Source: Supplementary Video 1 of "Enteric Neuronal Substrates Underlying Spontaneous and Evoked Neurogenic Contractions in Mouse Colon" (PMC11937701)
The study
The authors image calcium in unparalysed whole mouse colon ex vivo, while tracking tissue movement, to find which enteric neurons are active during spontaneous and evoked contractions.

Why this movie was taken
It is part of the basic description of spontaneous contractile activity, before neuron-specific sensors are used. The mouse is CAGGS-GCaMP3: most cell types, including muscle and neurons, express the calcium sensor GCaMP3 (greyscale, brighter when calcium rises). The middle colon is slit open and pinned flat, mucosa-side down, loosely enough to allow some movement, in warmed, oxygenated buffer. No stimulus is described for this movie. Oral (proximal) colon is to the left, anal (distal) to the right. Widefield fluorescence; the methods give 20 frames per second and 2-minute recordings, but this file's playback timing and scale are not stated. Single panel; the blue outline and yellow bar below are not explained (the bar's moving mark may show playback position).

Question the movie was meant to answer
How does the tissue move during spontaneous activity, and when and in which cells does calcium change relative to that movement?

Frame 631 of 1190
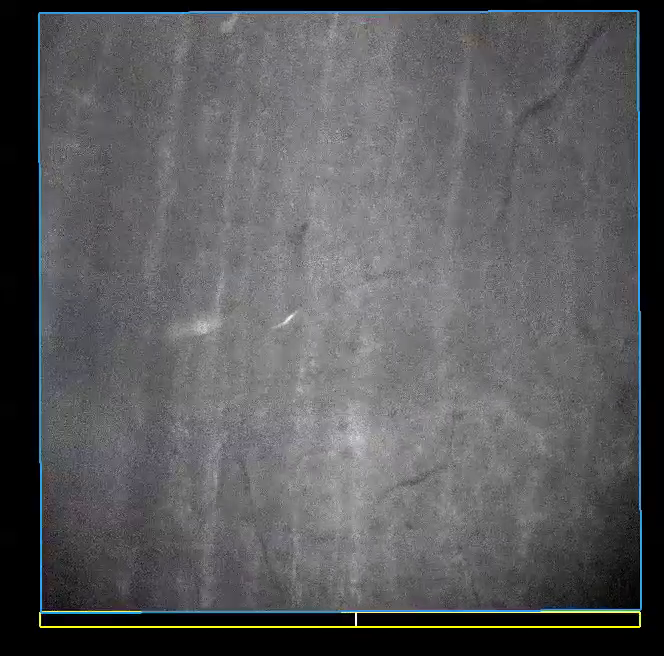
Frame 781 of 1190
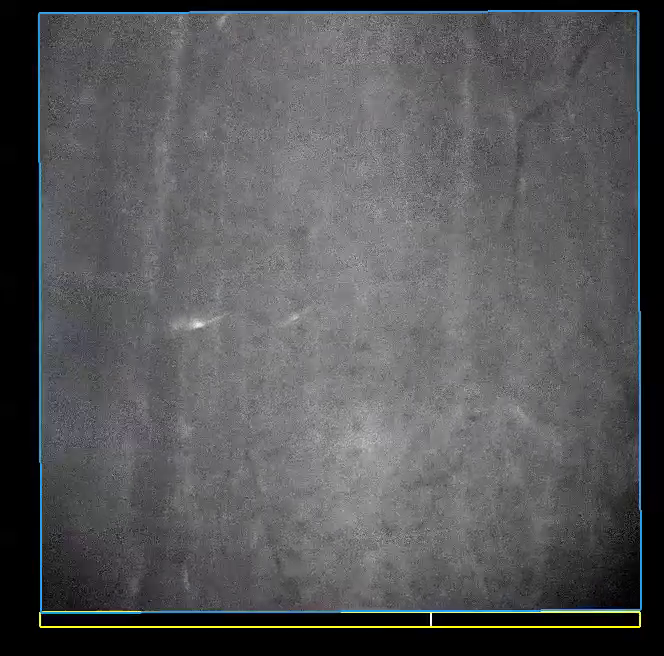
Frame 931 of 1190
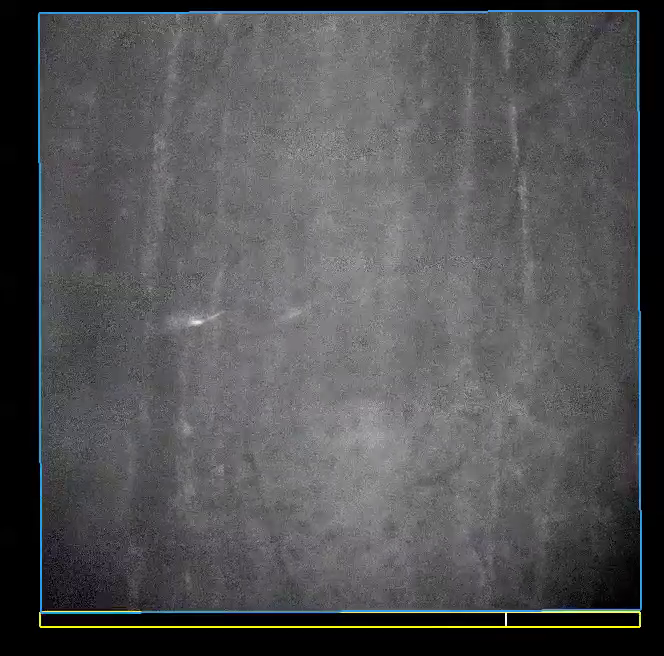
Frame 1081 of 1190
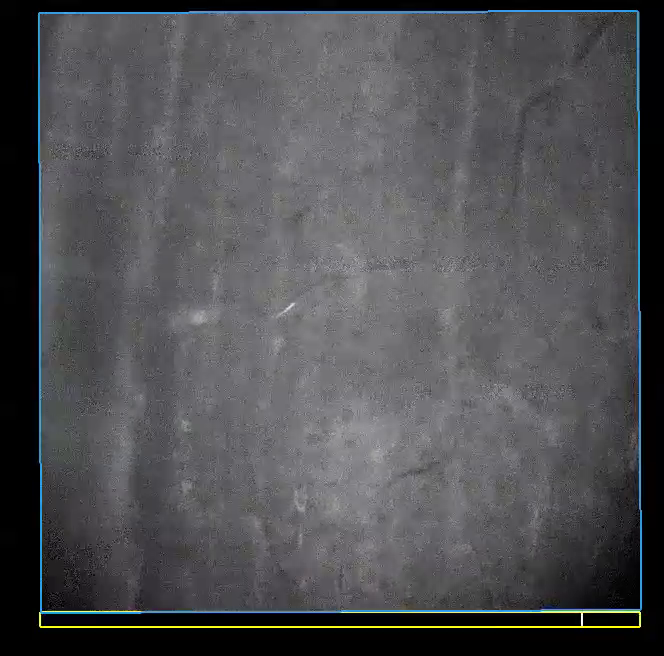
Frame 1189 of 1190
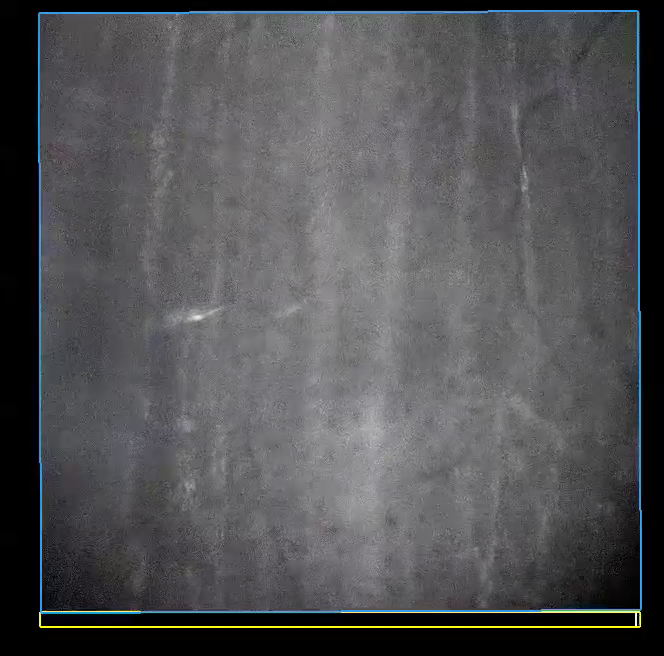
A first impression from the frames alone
The anal rhythm slows steadily after the contraction until the two ends lock, reversing the order of firing. Seen in frames and in the timings noted: anal flares near 495, 531, 571 and 607 lead oral volleys near 505, 549, 595 and 638 by about 10, 18, 24 and 31 frames, a drift of about 7 frames per cycle. The anal strand is lit alone at 578 and 611. The drift is then about 3 frames per cycle (roughly 640-940), about 2 (940-1071), and near zero by the last two cycles, when the anal strand leads by about 18. Order therefore changes from oral-first to anal-first without a visible trigger. The same 18-frame lead was passed near 531 without locking. A fixed pair of weakly coupled oscillators should slow whenever it nears its preferred phase, so the near-monotonic slowing suggests (inference) that the anal pacemaker's own period, or the coupling, was still recovering hundreds of frames after the contraction. Wave direction at rest could then depend on recent contractile history.

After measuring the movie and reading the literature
Two gut-muscle rhythms drift past each other
In one recording of resting mouse colon, calcium pulses in a strand at the anal side ran slightly faster than pulses further oral, gained one whole beat after a big contraction and came back to anal-first timing; loosely linked pacemakers can do this, but one slip cannot show whether the contraction caused it.

After the large contraction the colon wall settles into about 14 beats per minute, taking the 120 s axis of Figure 2 as the length of this movie. Circumferential strands light in turn. I registered the strand beside the anal vessel to that vessel and timed its flashes against five traces further oral.

The key tests of cause, namely drugs, repeated contractions and long recordings without one, cannot be run here. Everything below rests on one movie and one slip.

The first reader's timings are essentially right. The anal strand leads the oral bundle by 10 frames, gains a whole beat and ends leading by about 22; in between its nearest flash falls after the oral one. Drift falls from 5.1 to 2.2 frames per cycle, and constant drift fits worst in five of five traces.

Parts of the description fail. Drift was low for most traces at first and became fast around frame 520, when the tissue made its largest jerk since relaxing. Four of five traces were still drifting at the end, with a gradient of period across the field. And anal-first was not new: before the contraction the anal strand led in eight of eight pairings over two beats, by 12-18 frames, though the first beats were less regular.

Does the slowing show recovery from the contraction? This movie cannot tell. A fixed pair of weakly coupled oscillators lingers near its preferred phase, runs fast through the opposite phase and slows again, and simulated pairs often look like steady slowing. Drift at matched phase did not differ detectably early and late in five of five traces, but the intervals are wide. Fixed coupling beats uncoupled slowing clearly in the two middle strands. It loses in the other three, clearly in the reader's own oral pair and the far-oral trace, and forecasts those three less well. Adding a kick near 523 helps only the oral pair. Coupling seems needed; a declining frequency difference is not excluded.

The paper says phasic contractions travel both ways and plots a retrograde one (Figure 1), and I found no drift or slip reported in the passages and two figures examined. Slow-then-fast slipping between pacemaker domains is described in mouse small intestine, direction reversal in noisy coupled pacemakers has been modelled, and variable activation order is reported in colonic submucosal pacemaker cells. What remains is a colonic calcium example of a known behaviour. Cell identity, gap-junction coupling and any effect of the contraction are untested; the two other movies opened show neurons only.

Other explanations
1. Recovery after the contraction (the reader's), with or without coupling: 30%. For: quadratic slowing is the best of five models in oral_low, oral_mid and x120 (3 of 5) and a falling detuning improves mid_low; anal interval rises 38.0±0.2 to 40.9±0.3. Against: initial drift is near zero rather than fastest; the anal interval rises as a step and then stays flat (40.9, 40.8, 40.7) near the time it meets the others, as frequency pulling predicts; uncoupled slowing fits the middle strands poorly. 'Passed 18 frames without locking' is not decisive, since the pair lingered near that lead first.
2. Coupling plus a kick by the jerk at 523-525: 20%. For: timing; adding a kick improves oral_low (34.0 to 27.3). Against: no AICc gain of 2 in the other 4 of 5, and worse in mid2_low (30.7 to 35.3); one event; jerk may be a consequence.
3. Random wandering of periods: 5-10%. Late x120 interval varies (45.5±1.1 at 850-1010).
4. Artefact: below 3%. No identical repeated frames; strands in the same frames have different periods; vessel stays in view.

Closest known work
Nearest: PMC7494877 (opened, passages), mouse small intestine. At a frequency step between ICC domains the phase difference 'increased slowly at first and then, just at the dislocation, increased rapidly'. Same: slow-then-fast drift, one gained wave, coupled-oscillator explanation. Differs: small intestine, diameter maps, many beats.

PMC4740389 (opened, passages): weakly coupled ICC oscillator model; low coupling and noisy natural frequency give frequency steps, dislocations and reversed apparent direction. Differs: small intestine, no contraction history.

PMC7806270 (opened, passages): submucosal ICC of mouse colon fire about 15 cycles/min; frequency is stable while order of activation varies over time. Differs: no phase-drift analysis.

Left as new: one phase slip resolved in colonic calcium, following a neurogenic contraction. No paper on that link appeared in six searches, which cover open papers only.

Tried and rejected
Locking at the end: not seen in 4 of 5 traces. Constant drift: rejected. Exponential recovery: fits degenerate to a straight-line decline, so no recovery time can be given. Fixed coupling as a complete account: not upheld, it wins 2 of 5 traces; my first draft called the recovery idea 'not supported', now changed to 'cannot tell'. Simulated fixed pairs gave three-epoch slowing in 31-80% of runs, so slowing alone is no evidence of recovery. Other movies as controls: unusable. Raw anal trace before vessel registration: unreliable, redone.

